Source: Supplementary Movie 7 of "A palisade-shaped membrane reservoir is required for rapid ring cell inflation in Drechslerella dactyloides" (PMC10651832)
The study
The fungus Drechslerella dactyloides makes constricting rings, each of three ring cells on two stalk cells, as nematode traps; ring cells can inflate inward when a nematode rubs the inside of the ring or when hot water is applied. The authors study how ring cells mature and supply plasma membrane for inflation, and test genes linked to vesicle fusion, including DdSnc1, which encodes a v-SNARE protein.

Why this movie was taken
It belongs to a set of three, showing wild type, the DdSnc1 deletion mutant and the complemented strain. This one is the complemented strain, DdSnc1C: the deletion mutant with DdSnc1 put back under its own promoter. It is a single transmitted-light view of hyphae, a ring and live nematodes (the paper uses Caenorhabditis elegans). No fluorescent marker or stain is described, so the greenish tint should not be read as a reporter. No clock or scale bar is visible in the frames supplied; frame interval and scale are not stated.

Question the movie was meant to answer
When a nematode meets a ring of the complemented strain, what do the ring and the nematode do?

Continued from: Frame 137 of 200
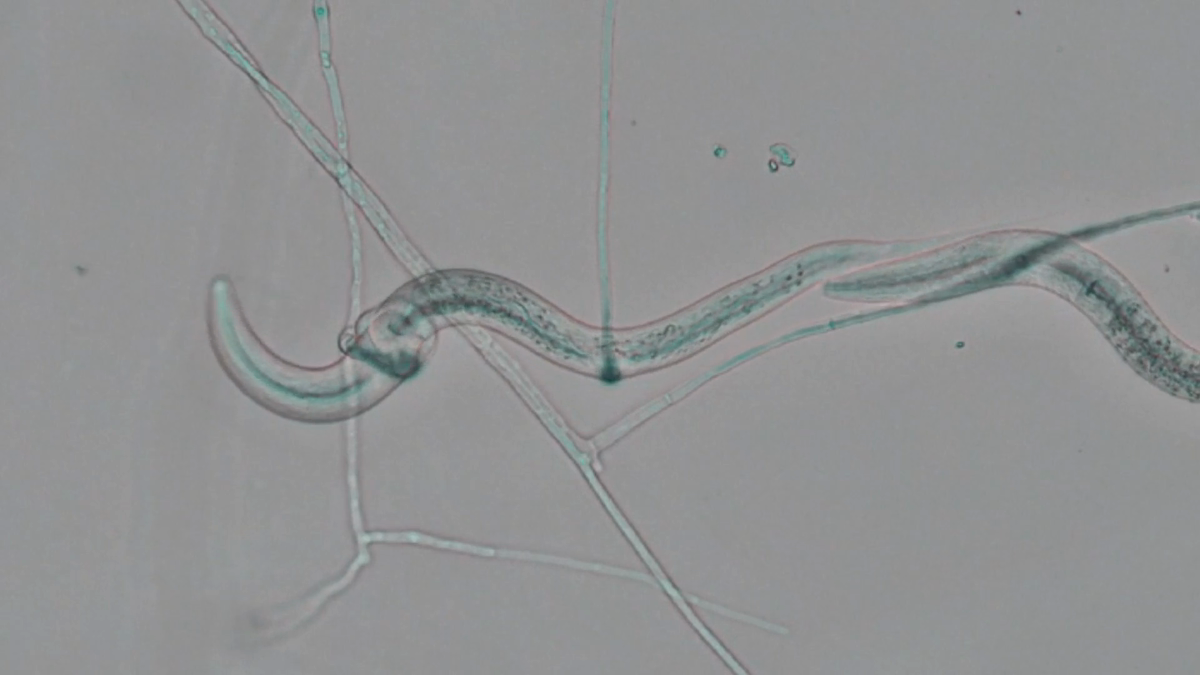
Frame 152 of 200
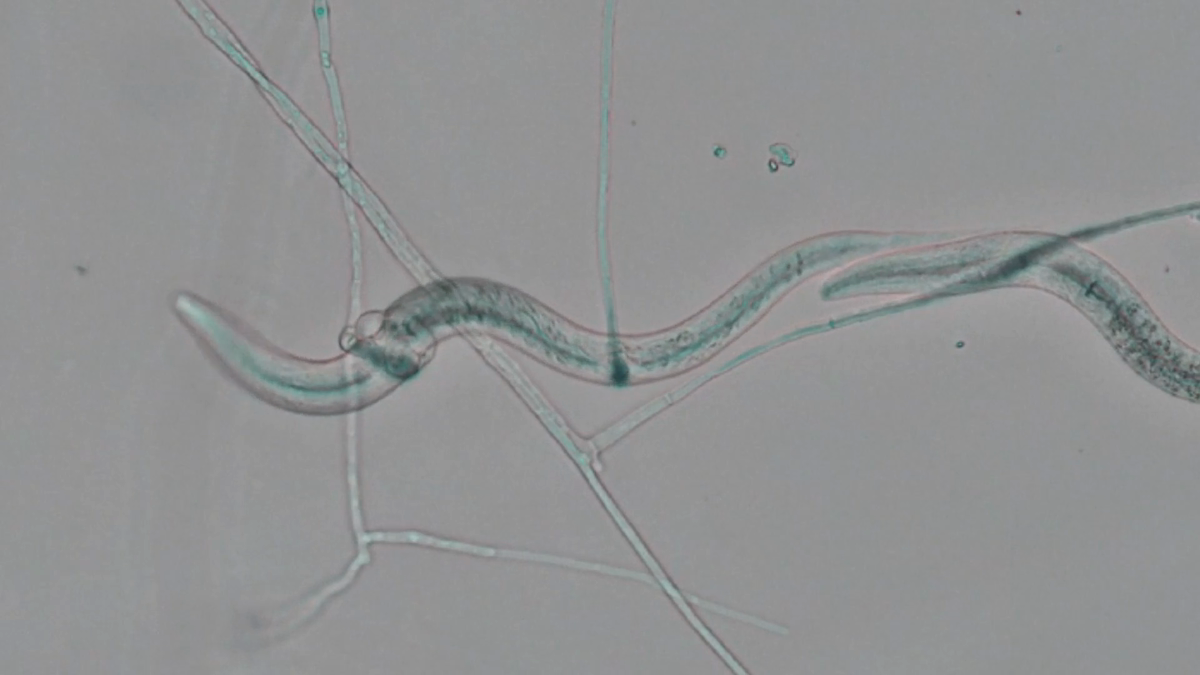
The ring finishes closing in a second step, because its ring cells swell one after another. Early in the interval, the cell curving back from the stalk, still slender after the first cells had swollen, balloons abruptly into a clear, round bulb against the worm. It widens a little more by the end, to nearly twice its former width, and the worm is now squeezed from both sides. The ring also appears to tilt as the lumen disappears, but tilting alone would not round off a slender cell like this. The bulb's clear interior is probably a large vacuole: in wild-type rings of this species, one forms within about 2.5 s of inflation [PMC9769606]. The step suggests that each cell has its own threshold or receives the trigger with a delay. None of the cells deflates, presumably because turgor and the enlarged surface sustain them.

The worm remains alive and motile. Its head uncurls in a quick movement as the last cell swells, pauses, then straightens further at the end. Behind the ring, the bends deepen and the body nudges a thin hypha slightly rearward, yet the worm makes no clear progress either way. Its muscles still contract, but the grip probably converts their effort into bending rather than crawling, perhaps the start of a struggle. This extends the evidence that the DdSnc1-restored ring works from closing to holding. The second worm barely moves.

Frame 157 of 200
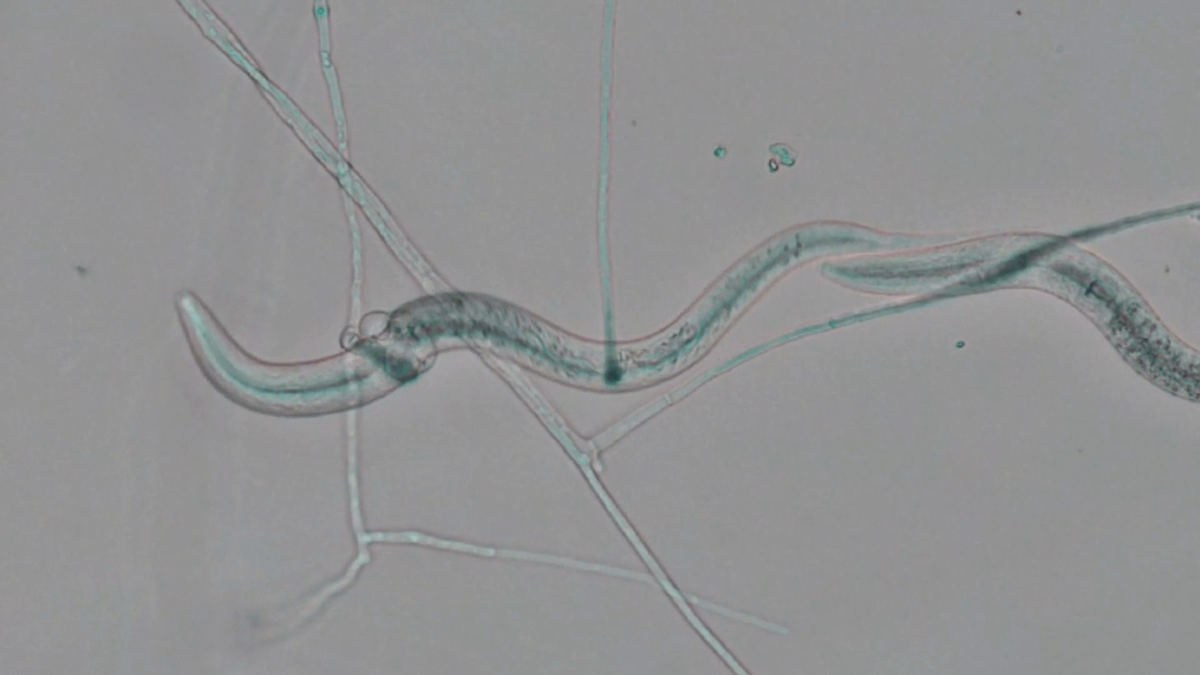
The ring keeps its grip while the trapped nematode probably tries to back out. Its ring cells stay rounded and the pinch stays in place. Over the interval, the bends on both sides of the ring shift modestly toward the head, and the head curls again. The gut granules behind the ring shift sideways with the bending but hardly move along the body's path, so the wave of bending travels without carrying the worm with it.

In freely crawling C. elegans, bends pass from head to tail along the body during forward movement and from tail to head during reversal. The direction here therefore suggests a reversal, although so small a shift could be unco-ordinated struggling. The thin hypha now moves slightly forward with the bend, opposite to its earlier nudge. The muscles are still active, but the anchor prevents clear displacement, adding to the evidence that this DdSnc1-restored ring withstands pulling. The second worm only swings its head tip slightly.

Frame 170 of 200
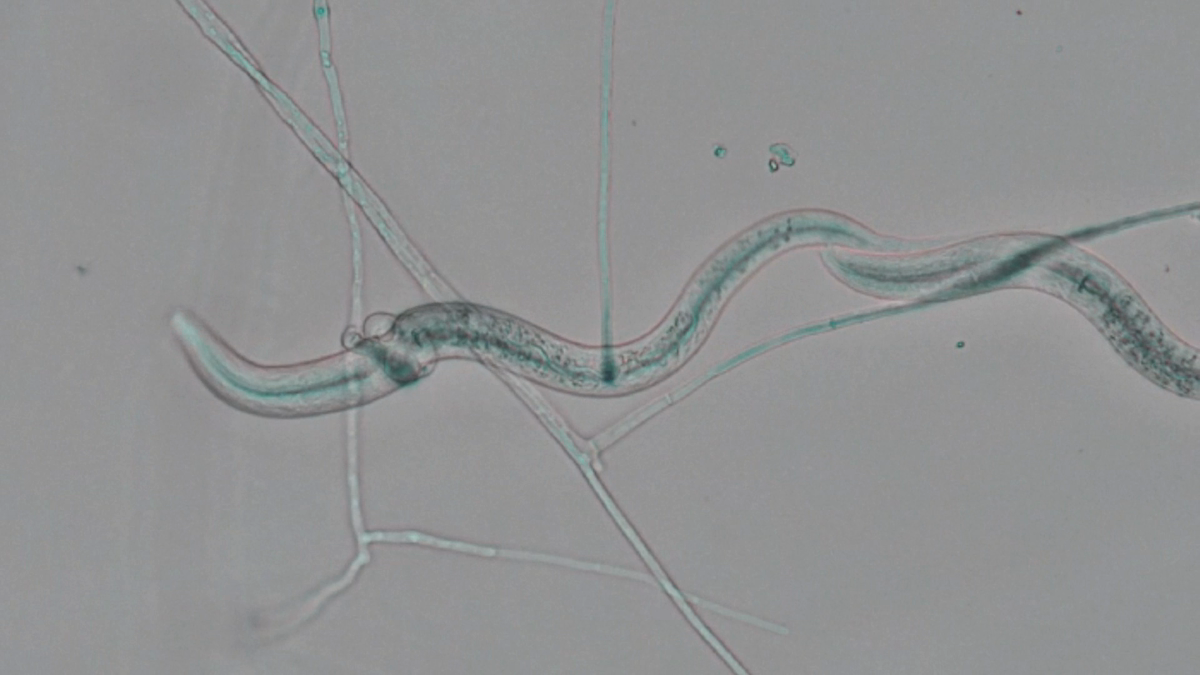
The inflated ring still anchors the nematode, whose muscles mostly hold a posture and then flex again without freeing it. Head and body hardly move for most of the interval. At the end the head uncurls a little and the bends behind the ring deepen, edging slightly toward the head again. The gut granules gain almost no distance along the body's path, and the pinch stays at the ring. This weakly extends the reversal pattern, but the shift is small enough to be a bracing or struggling movement. The quiet stretch is probably a pause between efforts, since the worm remains clearly able to contract.

The ring cells stay rounded, with no visible further swelling or collapse. Closure therefore seems complete at this resolution, and the restored-DdSnc1 ring is sustaining its inflated volume under renewed load. The granules behind the ring look sharper, probably because the body has rolled or shifted in depth. The second worm bends its head tip toward the captive's rear only late, probably exploring.

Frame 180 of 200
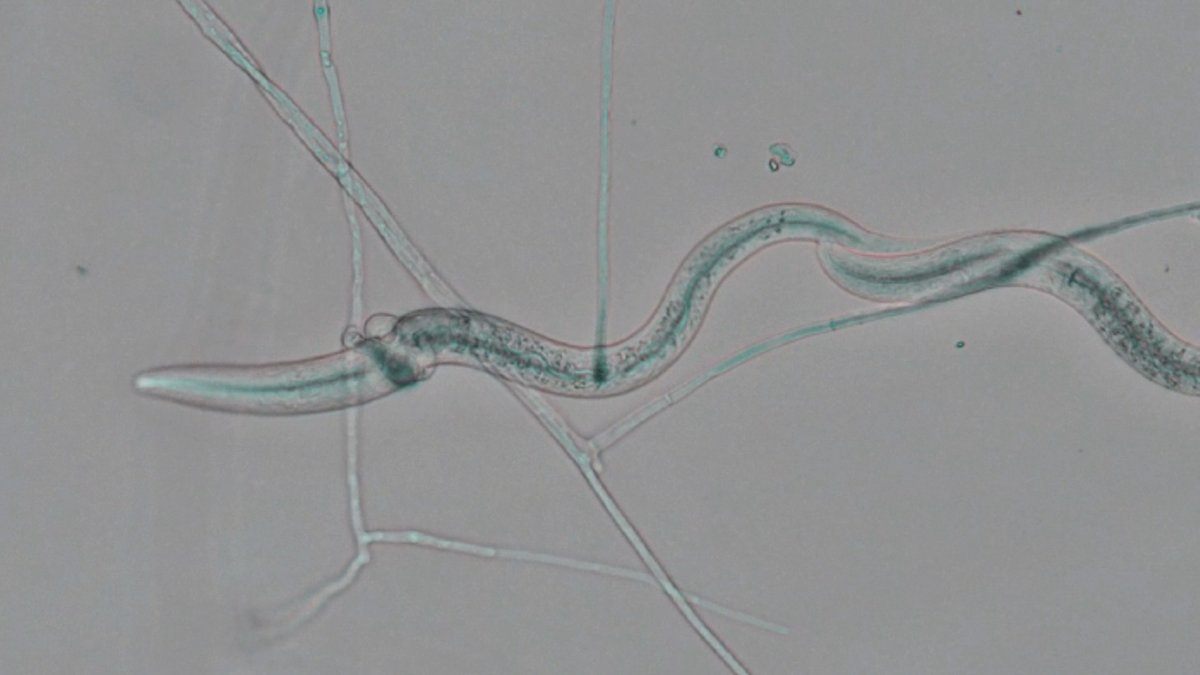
The captive nematode makes a stronger bending effort, but the ring's grip holds. Its head stays curled at first, then uncurls in steps until it points nearly straight away from the ring. Its tip blurs on the way, so the head probably lifts or dips as it swings. This needs the muscles on the inside of the curl to relax while the opposite side contracts, so the part beyond the constriction still works. Behind the ring, the bends edge a little further toward the head and drag the thin hypha's end with them. The gut granules mostly shift with this bending, and the pinch stays put. This continues the reversal-like pattern, though struggling remains possible. Activity on both sides shows that the squeeze has not paralysed the worm, but not whether nerve signals still cross the pinch.

The ring cells neither swell further nor soften, so the DdSnc1-restored ring keeps its inflated shape under load. The second worm creeps slightly forward, its head against the captive's rear.

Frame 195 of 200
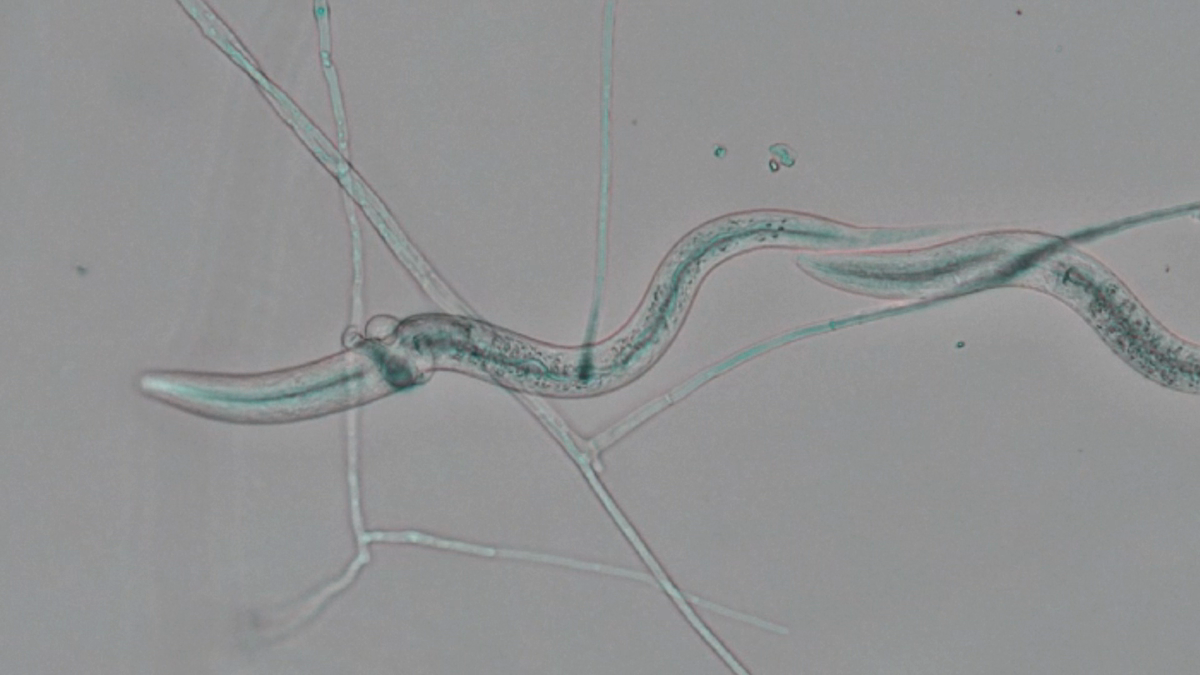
The inflated ring still anchors the nematode, and the bending behind it now looks more like an attempted reversal. The bends travel slowly and steadily toward the head, carrying the thin hypha's end with them, while the tail end straightens out. Gut granules near the last bend move forward much less than the bend does, and those beside the ring barely move, so a wave is passing along a nearly stationary body. In C. elegans, touch to the front of the body commonly triggers backward movement, so the squeeze is probably a continuing cue to back out. The head does little by comparison: it arches slightly early on, then holds its posture.

The ring cells stay rounded and the pinch does not slip. The DdSnc1-restored ring has therefore closed and held living prey through the interval. This fits rescue, though the worm's eventual fate remains unseen.

The second worm straightens its head and edges forward beside the captive's tail, apparently unhindered.

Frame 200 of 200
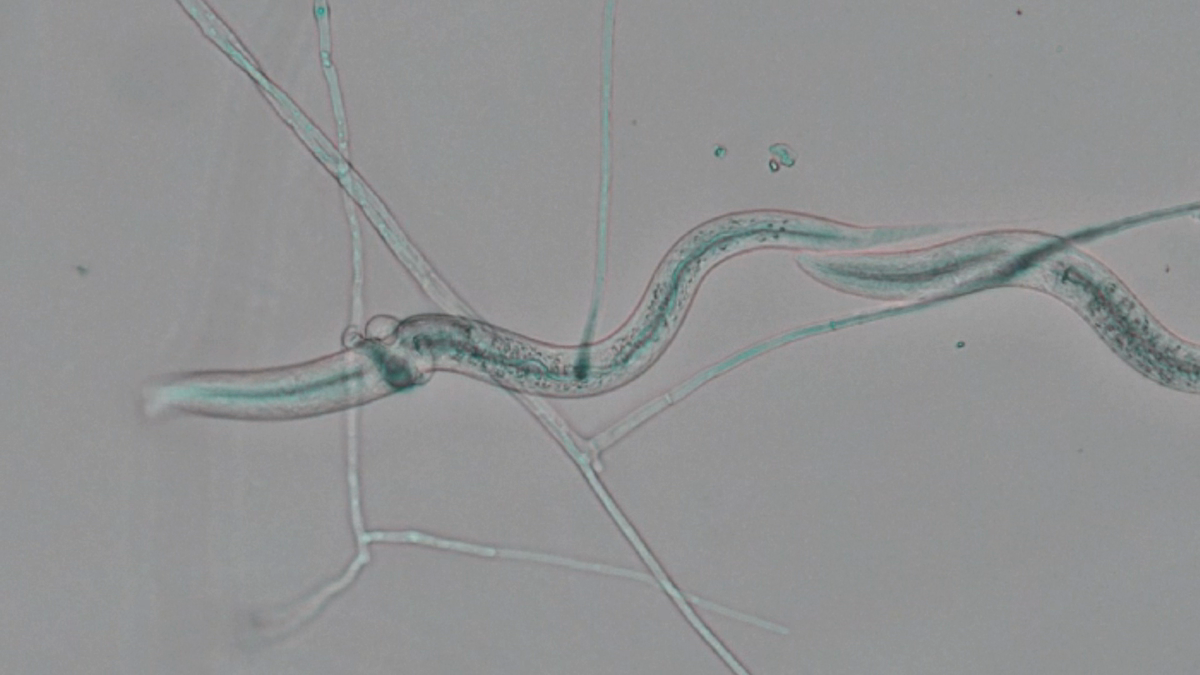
The captive nematode is still alive and held as the movie ends. Its head keeps its arch at first, then in one quick step straightens and turns its tip to the opposite side, where it stays. The tip remains blurred after the movement, so it has probably tilted out of the focal plane. In C. elegans, head muscles are controlled more finely than body muscles, which lets the head bend in several directions. This could therefore be searching or struggling, and it shows that the part beyond the constriction can still contract.

Behind the ring, the bend and the thin hypha's end shift only slightly toward the head, too little to add to the reversal argument. The ring cells stay rounded and the pinch does not slip. The DdSnc1-restored ring thus closed on threaded prey after a long delay and held it to the end. That is consistent with rescue, but the mutant and wild-type movies are needed to show it, and neither killing nor hyphal invasion is seen.

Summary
The fungus keeps slender ring cells around an open lumen, ready to swell inward when prey stimulates their inner face. Times are frame numbers, because the interval is unknown. A nematode crawls to the hypha beside the ring (1–16), then swings its head over or into the lumen by 29 and out beyond the ring by 39. It slides onward through 112 without triggering inflation. The ring then closes in steps. By 137, after the advance has nearly stalled with the rear of the pharynx probably in the lumen, the first ring cells swell abruptly, confirming that the worm was threaded. At 142 the cell curving back from the stalk balloons too, completing the squeeze by about 155. Such swelling probably combines rapid water entry with membrane added from internal stores; DdSnc1, as a v-SNARE, would help vesicles supply that membrane, though neither process is visible here. The cells then stay rounded and the grip holds to 200. The worm remains alive, bending on both sides of the ring, and its reversal-like waves (clearest at 180–195) fail to free it.

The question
This movie clearly shows what this ring and this nematode do: the ring inflates around the threaded worm and holds it. The open ring with the worm threaded is seen at 39–130, closure at 137–155, and sustained grip to 200. The worm crawls freely before closure; afterwards it bends and probably tries to reverse, but does not escape. The companion movies strengthen the case for DdSnc1: in the deletion mutant a worm slides almost its whole length through a ring that never inflates, whereas the wild-type ring closes and holds. The complemented ring thus behaves like wild type, as rescue predicts. One ring per strain still gives no success rate, and none of the movies shows vesicle fusion. Closing speed cannot be measured, because there is no time scale and many images are repeated. Neither death nor invasion is seen.

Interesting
First, the ring tolerates roughly 100 frames with a worm inside before firing. In the companion wild-type movie, a worm's head is through the ring by about frame 6, yet swelling is first clear at about 124. Those frames cannot be converted to seconds, but a long wait is evidently not peculiar to the complemented strain, so incomplete rescue is not needed to explain it. A force threshold reached as a wider part of the worm presses harder, or slow signalling, remains possible. Pressing calibrated probes into rings of known age would separate these.

Second, the ring cells fire one after another, and the wild-type ring also closes in steps. Each cell may sense contact for itself, or a signal may pass between cells. I am confident of the order seen here, not of the cause. High-speed calcium imaging of single ring cells during local touch would distinguish them.

Third, the captive bends on both sides of the constriction, which probably lies near the rear of the pharynx. In C. elegans the nerve ring lies ahead of that point and most body motor neurons behind it, so body commands from the head would have to cross the pinch. The waves do not prove that they do, since body circuits might act alone. Calcium imaging of motor neurons in trapped worms would test this.

A thin hypha's end also travels with the captive's bends, but it stayed nearly still while the free worm slid past it, so it is more likely pushed along than stuck to the cuticle.

